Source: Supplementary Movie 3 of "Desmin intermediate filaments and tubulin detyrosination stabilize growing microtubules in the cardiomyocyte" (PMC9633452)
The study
The authors isolate ventricular heart muscle cells from adult rats, culture them for about 48 h with adenoviruses, and test how the intermediate filament protein desmin and the tyrosination state of tubulin affect microtubule dynamics.

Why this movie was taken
It is the control (label "Scram", scrambled shRNA) for a companion movie of cells in which desmin is depleted by shRNA. The living cell expresses EB3-GFP, which marks the plus-ends of growing microtubules; signal at a tip is present while that microtubule grows. EB3-GFP also gives a fainter, non-specific label of the Z-disk regions, the transverse bands that mark sarcomere boundaries, so they serve as position markers. Single panel, one colour channel, shown in a blue-to-white scale that appears to represent intensity. Airyscan confocal, 40x oil objective, 1 frame per second; the printed clock (min:s) runs from 00:00 to 03:42. Scale bar 2 µm.

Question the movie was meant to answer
In a control heart muscle cell, where and how do growing microtubule ends start, move, pause and disappear relative to the Z-disks?

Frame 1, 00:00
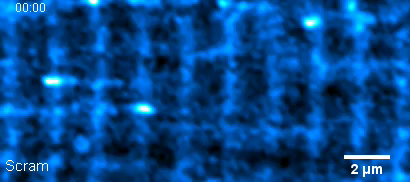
This is the inside of an adult rat ventricular myocyte, where microtubules thread between tightly packed myofibrils. The Z-disks anchor the thin filaments of neighbouring sarcomeres, and desmin filaments wrap and link them. Each microtubule grows by adding GTP-tubulin at its plus-end, and EB3 binds the young lattice just behind the tip, so an EB3-GFP comet lasts only while growth continues and fades when the end pauses or shrinks. Other work shows that detyrosinated microtubules associate with desmin and can buckle under load as the sarcomere shortens. The experiment asks whether desmin at the Z-disk influences where growing ends start, stall or are lost; this scrambled-shRNA cell, with its desmin intact, gives the baseline.

The cell appears relaxed and well ordered, with faint Z-disk bands about 1.9 µm apart, a normal sarcomere length. Few plus-ends are growing in this plane: three strong comets inside the field and another cut off at its edge. All lie on or beside a Z-disk, and the clearest two are stretched along the myofibril axis, as expected for longitudinal microtubules. One has a fainter tail on one side, perhaps older lattice behind its tip, but a single frame cannot establish direction, or whether these ends are starting, pausing or just passing the Z-disk.

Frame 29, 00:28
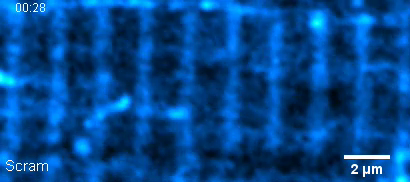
The first growing ends cross sarcomeres in opposite directions, so neighbouring microtubules here are antiparallel. The leftmost end barely leaves its Z-disk for about 5 s, then runs at roughly 0.11 µm/s, passes the next Z-disk at about 00:20 without slowing, and leaves the field by 00:26; its faint tail proves to be the older lattice behind it. The other hesitates beside its Z-disk for about 8 s, then advances at about half that speed and is still roughly 0.5 µm short of the next Z-disk. Both thus hesitate beside a Z-disk before running, but one then crosses a Z-disk freely, and two tracks cannot show that desmin is the cause.

At the Z-disk between their starting points, EB3 appears by 00:14 on a bent segment. One end grows obliquely into the next sarcomere at about 0.06 µm/s, while the other creeps the opposite way at about 0.025 µm/s and dims without disappearing. This could be new growth, rescue, or ends entering the focal plane.

The comet at the far Z-disk fades in place by 00:14, and EB3 returns there by 00:23–00:28, consistent with a pause or loss followed by regrowth, or with a second microtubule arriving.

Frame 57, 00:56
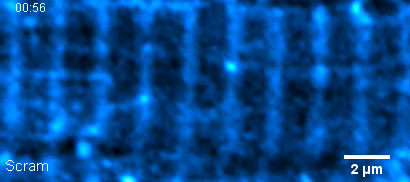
Growing ends often slow as they reach Z-disks, here in three tracks and in both directions. The oblique end grows at about 0.055 µm/s until 00:40, is brightest just short of the next Z-disk, then nearly stops; it has sat there as a small EB3 spot since 00:51, its older lattice kinked behind it. A mid-field end growing the opposite way slows from about 0.07 to 0.03 µm/s and is creeping over its Z-disk from 00:51. The end approaching its Z-disk at 00:28 reaches it and lingers from 00:33 to 00:42, edges past, and loses EB3 by 00:56, so a Z-disk is not an absolute barrier.

The slow partner of the oblique end never stops: it keeps a weak cap, then speeds up to about 0.06 µm/s and reaches the adjacent Z-disk by 00:56, so approach to a Z-disk does not always brake growth. Another EB3 spot appears behind it from about 00:50, beside the third Z-disk.

A shrinking comet suggests GTP-tubulin addition failing to replace the aging cap, perhaps through crowding or desmin-linked contacts. The round spot below never moves; it may be an end growing out of plane, or non-specific label.

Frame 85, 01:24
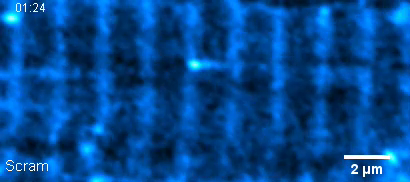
Z-disk stalls end in different ways here: one growing end resumes while others lose EB3 in place. The mid-field end leaves the Z-disk where it parked, hesitates from about 01:01 to 01:10 just beyond it, then accelerates to roughly 0.1 µm/s. As it does so, its comet lengthens, because faster addition lays down more young lattice before EB3's binding sites mature. It reaches the next Z-disk by 01:24 without visible slowing, which tempers my earlier claim that ends slow on approach.

The oblique end dims at its Z-disk and is gone by 01:15, and the end that reached the adjacent Z-disk at 00:56 also fades. Growth stopped, but EB3 alone cannot tell pausing from shrinkage. The spot behind that second end flickers beside its Z-disk without advancing, perhaps a stalled tip repeatedly regaining its cap.

New ends appear near the field edges, including one at the leftmost Z-disk by 01:24; they probably grew in from outside.

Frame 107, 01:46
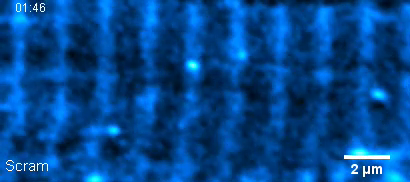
Stalling at Z-disks can be reversible, and an end can regain its EB3-binding cap without going anywhere. The mid-field end stays at its Z-disk for all 22 s: EB3 fades almost completely by 01:35 while the lattice behind stays visible, then returns at the same place by 01:39 and is strong by 01:46. This looks like a pause or very short shrinkage followed by rescue, so some retained contact may protect the lattice; another end arriving there is less likely. It also stalled after all, which revives the slowing I had tempered.

EB3 also returns briefly at the fourth Z-disk (01:31–01:39), at the spot where the oblique end had faded and with a faint line of lattice still leading to it: probably a failed rescue.

The flickering end beside the third Z-disk creeps across it from about 01:35, then moves into the next sarcomere at roughly 0.04 µm/s, a slow escape. The leftmost end instead slows just past its Z-disk and loses EB3 by 01:46. A new EB3 spot appears beside the sixth Z-disk by 01:45.

Near the right edge an end first seen in mid-sarcomere, about 0.9 µm from its Z-disk, creeps toward it at about 0.03 µm/s and is still 0.5 µm short.

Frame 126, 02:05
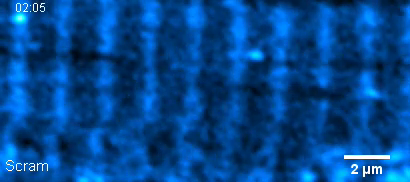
The cap that re-formed at the Z-disk supported real growth: the mid-field end leaves by 01:52, moves at about 0.08 µm/s, then halts with a slightly bent tip near mid-sarcomere at 01:59–02:02 and loses EB3 by 02:05. The end that escaped past the third Z-disk also slows inside the sarcomere, from about 01:52, and fades by 02:02. Growth can therefore fail away from Z-disks too, perhaps against neighbouring organelles or myofibrils, or when a cap happens to run out; a tip tilting out of focus could look the same.

From the sixth Z-disk, an end creeps off in the opposite direction at about 0.03 µm/s and is still growing.

The end near the right edge continues toward its Z-disk, is brightest at about 01:53, stops roughly 0.2 µm short of it and then loses half its EB3 signal, so it joins the ends that stall beside a Z-disk. EB3 also brightens at the leftmost Z-disk by 02:02, either from regrowth there or from an end entering focus.

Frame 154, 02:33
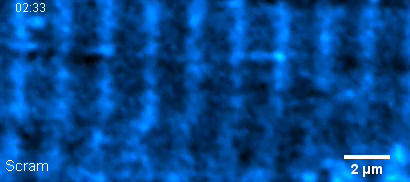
Several ends lose EB3 at or near Z-disks, and EB3 often peaks just before it is lost. The end that left the sixth Z-disk crosses the whole sarcomere, slowing from about 0.06 to 0.03 µm/s. It is bright as it reaches the seventh Z-disk at 02:24, then dims there by 02:33 while its older lattice stays visible, so it has probably paused rather than shrunk far. A new end, clear by 02:10 as a long faint comet trailing back toward the fifth Z-disk, grows in the other direction to the fourth, brightens there at 02:28, and dims within 5 s. Higher on the fifth Z-disk, EB3 lights up in place at 02:16–02:22, at the end of a faint line of lattice, and is gone by 02:24.

The right-hand end only hesitated: it regains EB3, creeps across its Z-disk at about 0.03 µm/s, then dims strongly near mid-sarcomere, roughly 0.8 µm beyond. At the leftmost Z-disk, EB3 largely disappears by 02:14; a weak comet then leaves slowly from 02:19, perhaps the same end rescued. Z-disks thus seem to favour both stalling and restarting, though desmin's part remains untested here.

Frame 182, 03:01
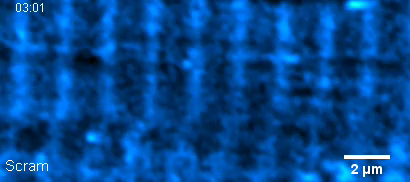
Z-disks act here as places where ends both hold and resume growth. At the seventh Z-disk, the end that had dimmed regains a strong EB3 cap by 02:38 at the same spot, with its older lattice still trailing behind. This supports my reading of a pause rather than long shrinkage. It then creeps only about 0.4 µm past the disk, near 0.02 µm/s, and its cap weakens from 02:56, so a rescued end is not necessarily a fast one. At the fifth Z-disk, EB3 returns by 02:47 where it had flashed and faded, and an end then creeps off on the side away from its old lattice, probably a second rescue.

At the ninth Z-disk, at the field edge, EB3 appears by 02:38 and weakens by 02:47. An end then leaves toward the eighth at roughly 0.04 µm/s, its comet longer by 03:01. This may be a stalled end restarting, or one entering focus.

A compact spot lower down, just off the third Z-disk's line, also creeps at only about 0.02 µm/s, strongest at 02:38–02:47: probably a slow tip holding a partial cap, though growth out of the plane would look similar. The right-hand end is nearly dark, but a faint trace moves on toward the eighth Z-disk until about 02:40, so it may have kept growing beyond the point where it dimmed.

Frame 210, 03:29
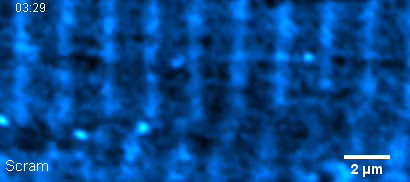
Most ends here grow slowly, at about 0.03 µm/s, and several lose EB3 well away from a Z-disk. The end that crossed the seventh Z-disk strengthens its cap to 03:20, then nearly halts past mid-sarcomere as the cap shrinks. Two ends I described as barely advancing do grow: the one beside the fifth Z-disk creeps toward the fourth and stalls mid-sarcomere from 03:20. The lower one almost loses EB3 by 03:10, then slowly advances and brightens again by 03:29, consistent with rescue. The end from the ninth Z-disk vanishes before reaching the eighth.

A faster end below the myofibrils is brightest just short of the second Z-disk's line, lengthens its comet while crossing at nearly 0.08 µm/s, and has lost EB3 by 03:29. Near the fourth Z-disk's lower end, EB3 disappears by 03:20 and returns almost in place by 03:29, again consistent with retained lattice or a second arrival. Z-disks therefore seem to bias stalling and restarting, probably alongside intrinsic cap loss elsewhere.

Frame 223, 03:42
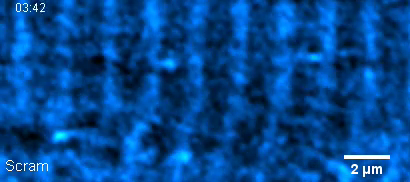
A rescued end can change gear here: the lower one, which nearly lost its cap at 03:10, creeps at about 0.04 µm/s until 03:33, then speeds to about 0.08 µm/s as its comet draws out into a tail. It passes the second Z-disk's line near 03:38 without visibly stalling, although it runs below the clearest bands and so may touch fewer Z-disk contacts.

Other ends keep losing and regaining EB3 between Z-disks. The one between the fifth and fourth nearly vanishes by 03:36, then reappears slightly farther toward the fourth and strengthens, probably a pause with rescue. The end beyond the seventh brightens at 03:36, but advances only about 0.2 µm before halting short of the eighth and dimming. At the fourth's lower end, the returned cap fades again by 03:36, so that recovery was brief.

In this control cell, Z-disks look like frequent but leaky sites of stalling and restarting; attributing that to desmin requires the depleted cells.

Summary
In this control adult myocyte, microtubules grow lengthwise through sarcomeres whose spacing stays near 1.9 µm, so the cell is relaxed and contraction does not explain the stalls. EB3 binds young lattice behind a plus-end and reports its growth. Few ends grow at once, and they run in both directions, typically near 0.03 µm/s with faster runs up to about 0.13 µm/s. By 00:26 one end had crossed a sarcomere and the next Z-disk without slowing; most others were slower. At 00:56 several ends sat at Z-disks. One of them later left and crossed another sarcomere by 01:24. It then nearly lost EB3 at its next Z-disk by 01:35, regained it there by 01:39, and failed mid-sarcomere by 02:05. Another end dimmed at the seventh Z-disk at 02:33 and recovered by 02:38. From 03:01, ends crept, faded and recovered both at Z-disks and between them, while one sped up below the clearest myofibrils. Growth is thus intermittent, with Z-disks as leaky stalling and restarting sites.

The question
Partly answered. Growing ends often slow, hold or lose EB3 at or near Z-disks (00:33–00:56, 01:35, 02:24–02:33), and several resume there (01:39–01:52, 02:38, 02:47). In nine ends followed along the myofibrils, about 60% of the near-stationary moments (below 0.02 µm/s) fell within 0.3 µm of a Z-disk, against about 32% expected from random positions; median speed was about 0.025 µm/s there and 0.038 µm/s elsewhere. The preference is incomplete: ends cross Z-disks, and some fade mid-sarcomere (02:02–02:05, 03:20–03:36). Starts are least certain, because nucleation, rescue and entry into focus look alike. EB3 loss likewise cannot separate pausing from shrinkage or exit from the plane. The count rests on few tracks in one cell, the Z-disk label itself slightly biases tip positions, and a control cell alone cannot show that desmin causes the bias.

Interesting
1. EB3 returns almost exactly where it faded (01:35–01:39, 02:33–02:38, and more briefly 01:31 and 02:47). The lattice may be held at Z-disks, by desmin or by rescue factors such as CLASPs. In purified systems, ends stalled against a barrier are prone to catastrophe, and CLASP suppresses this and promotes rescue (PMC6035287). I am moderately sure these are the same ends. Imaging labelled tubulin with EB3, then depleting desmin or CLASPs, would test it.

2. Neighbouring ends grow in opposite directions (00:00–00:28, 02:10–02:33). I am confident of the opposed growth. It probably reflects dispersed, non-centrosomal origins; in skeletal muscle fibres, static Golgi elements nucleate microtubules that grow both ways (PMC6759837). Regrowth after nocodazole washout, with γ-tubulin and organelle markers, could locate such sites here.

3. Single ends switch speed, and some comets lengthen as they accelerate (01:14–01:20, 03:26–03:38). This fits comet length being set by growth speed times the lifetime of EB3's binding sites (PMC7018511). I am fairly sure of it in those two tracks, but across all ends the link is weak (about 0.7 µm when slow, 0.9 µm when fast), and the fastest end does not show it. The cause of the switches is a guess: crowding or contacts may slow tips, and fewer contacts below the myofibrils may free them. Tracking speed and comet length in three dimensions, with desmin and mitochondria labelled, would test this.

